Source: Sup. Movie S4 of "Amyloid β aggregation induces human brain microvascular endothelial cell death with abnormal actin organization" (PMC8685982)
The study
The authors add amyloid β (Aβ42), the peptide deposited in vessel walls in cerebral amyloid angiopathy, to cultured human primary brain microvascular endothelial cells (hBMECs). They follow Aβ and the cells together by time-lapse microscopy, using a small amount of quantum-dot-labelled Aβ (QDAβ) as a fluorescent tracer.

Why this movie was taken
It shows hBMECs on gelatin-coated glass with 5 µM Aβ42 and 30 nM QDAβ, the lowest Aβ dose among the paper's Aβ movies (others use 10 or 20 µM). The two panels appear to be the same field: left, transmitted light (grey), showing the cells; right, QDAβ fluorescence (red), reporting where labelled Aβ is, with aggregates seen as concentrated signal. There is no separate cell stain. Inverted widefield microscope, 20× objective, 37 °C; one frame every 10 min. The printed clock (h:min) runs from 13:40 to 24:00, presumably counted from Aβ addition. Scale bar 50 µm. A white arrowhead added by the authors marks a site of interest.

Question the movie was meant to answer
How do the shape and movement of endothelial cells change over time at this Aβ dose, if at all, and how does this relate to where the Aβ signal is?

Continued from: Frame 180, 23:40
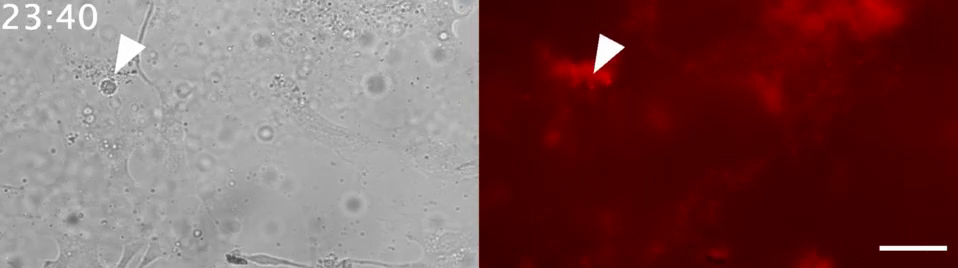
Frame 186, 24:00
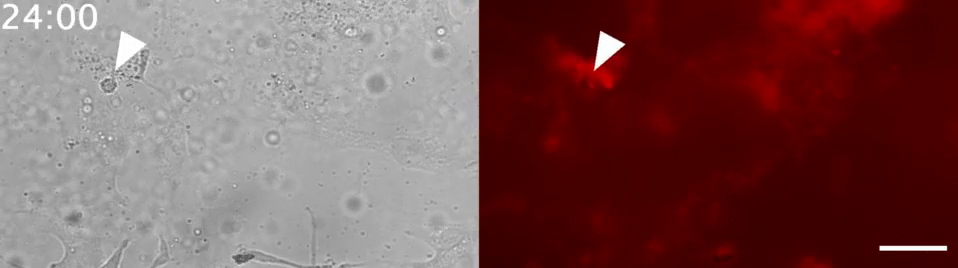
The strand-like cell beside the marked fragment loses its long upper anchor. Its cable still reaches the upper edge at 23:40 and has drawn in by 24:00 to a compact, dark, kinked body about 25–30 µm long, with most of the shortening after 23:50. Adhesion failure under contractile tension explains this best. The cell now lies against the fragment's Aβ-laden granules. The fragment barely travels, but its QDAβ tilts and the lobe on its lower side sharpens, so Aβ is probably shifting with the granules.

The main body remains a flat, faint sheet, so its re-spreading persists. The particle-bearing strand slides about 6 µm and now carries a thin, straight process roughly 40 µm long, either a new protrusion or a tether that has become visible.

By 24 h at this dose, one cell has lost its Aβ-laden end and its body has re-spread, without uniform collapse. Aβ has nonetheless built up: it stands out about three times as strongly at the marked site as at 13:40, and spreads as a haze and lacy deposit over part of the field. Many retractions occur without a visible patch at the moving edge, but Aβ-rich granules tend to stay behind as bodies pull away.

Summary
Brain endothelial cells on gelatin balance actin-driven spreading and adhesion against actomyosin contraction. Here one cell is pulled apart between its moving body and an Aβ-laden end. At 13:40 most cells are flat, with small QDAβ patches over some granule clusters. An elongated granular cell carries the brightest patch at one end, marked from 15:50. This end gathers its contents by 17:00, loses a long anchor by 17:10 and separates from the body by a narrowing bridge (17:50–18:50). As the body moves about 35 µm away (18:10–19:20), the nearer part of the marked patch stays almost still. The bridge becomes a taut cable and parts by 20:30, leaving a rounded fragment about 12 µm across. Its later creep toward a neighbouring cell looks like towing. The body absorbs its tail, draws into a cable from 22:10 and re-flattens by 23:40.

Aβ builds up throughout. The marked patch's peak above its surroundings roughly triples between 13:40 and 24:00, and from about 19:30 a broad deposit grows at the upper right. Brief dips and recoveries of the whole field's fluorescence hide this in single steps.

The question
Largely answered for shape and movement. At 5 µM Aβ, cells stay motile and there is no general rounding, but the cell with the most prominent Aβ is cut: its Aβ-laden end is held, stretched to a thread and severed (20:30). The authors' legend likewise describes the marked site as a part of a cell where Aβ aggregated and was broken off. Two joined cells cannot be strictly excluded, but no boundary is visible before the break. The relation to Aβ is local: Aβ-rich granules tend to lag or stay while bodies pull away, although many edges retract without a visible patch. In the paper's Aβ-free control movie, a cell also forms taut arches and cables, releases anchors and re-spreads, so those changes alone are not Aβ-specific; no granule-laden severed remnant is apparent there. In the 10 µM movie, Aβ-bearing granule clusters stay put while a cell is stretched between them. Anchoring by Aβ is therefore plausible, but this movie does not measure adhesion or prove cause.

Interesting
1. Early QDAβ patches travel with cells, including one that moves about 70 µm by 17:50, yet later ones are nearly fixed. Growing aggregates may become attached to the glass. Tracking patch mobility against aggregate size, with surface quenching and LAMP1 or membrane markers, would separate cargo from anchor.

2. Patches grow at 5 µM. In cell-free tests with the same kind of tracer, no fibrils were seen at 6.3 µM Aβ42 (PMC2794548), so cells may concentrate Aβ locally; conditions differ, and the deposit type is unknown here. Matched cell-free fields with an amyloid dye would test this.

3. The fragment could be severed because Aβ strengthens attachment or because the link weakens. Traction-force microscopy, a nuclear and a membrane label, and dissolving or blocking aggregates before the break would distinguish these.

4. The carried particle is dark in fluorescence early but has QDAβ beside it from about 20:50. Aβ may adsorb to debris or be delivered by the cell; inert beads with and without cells would tell.

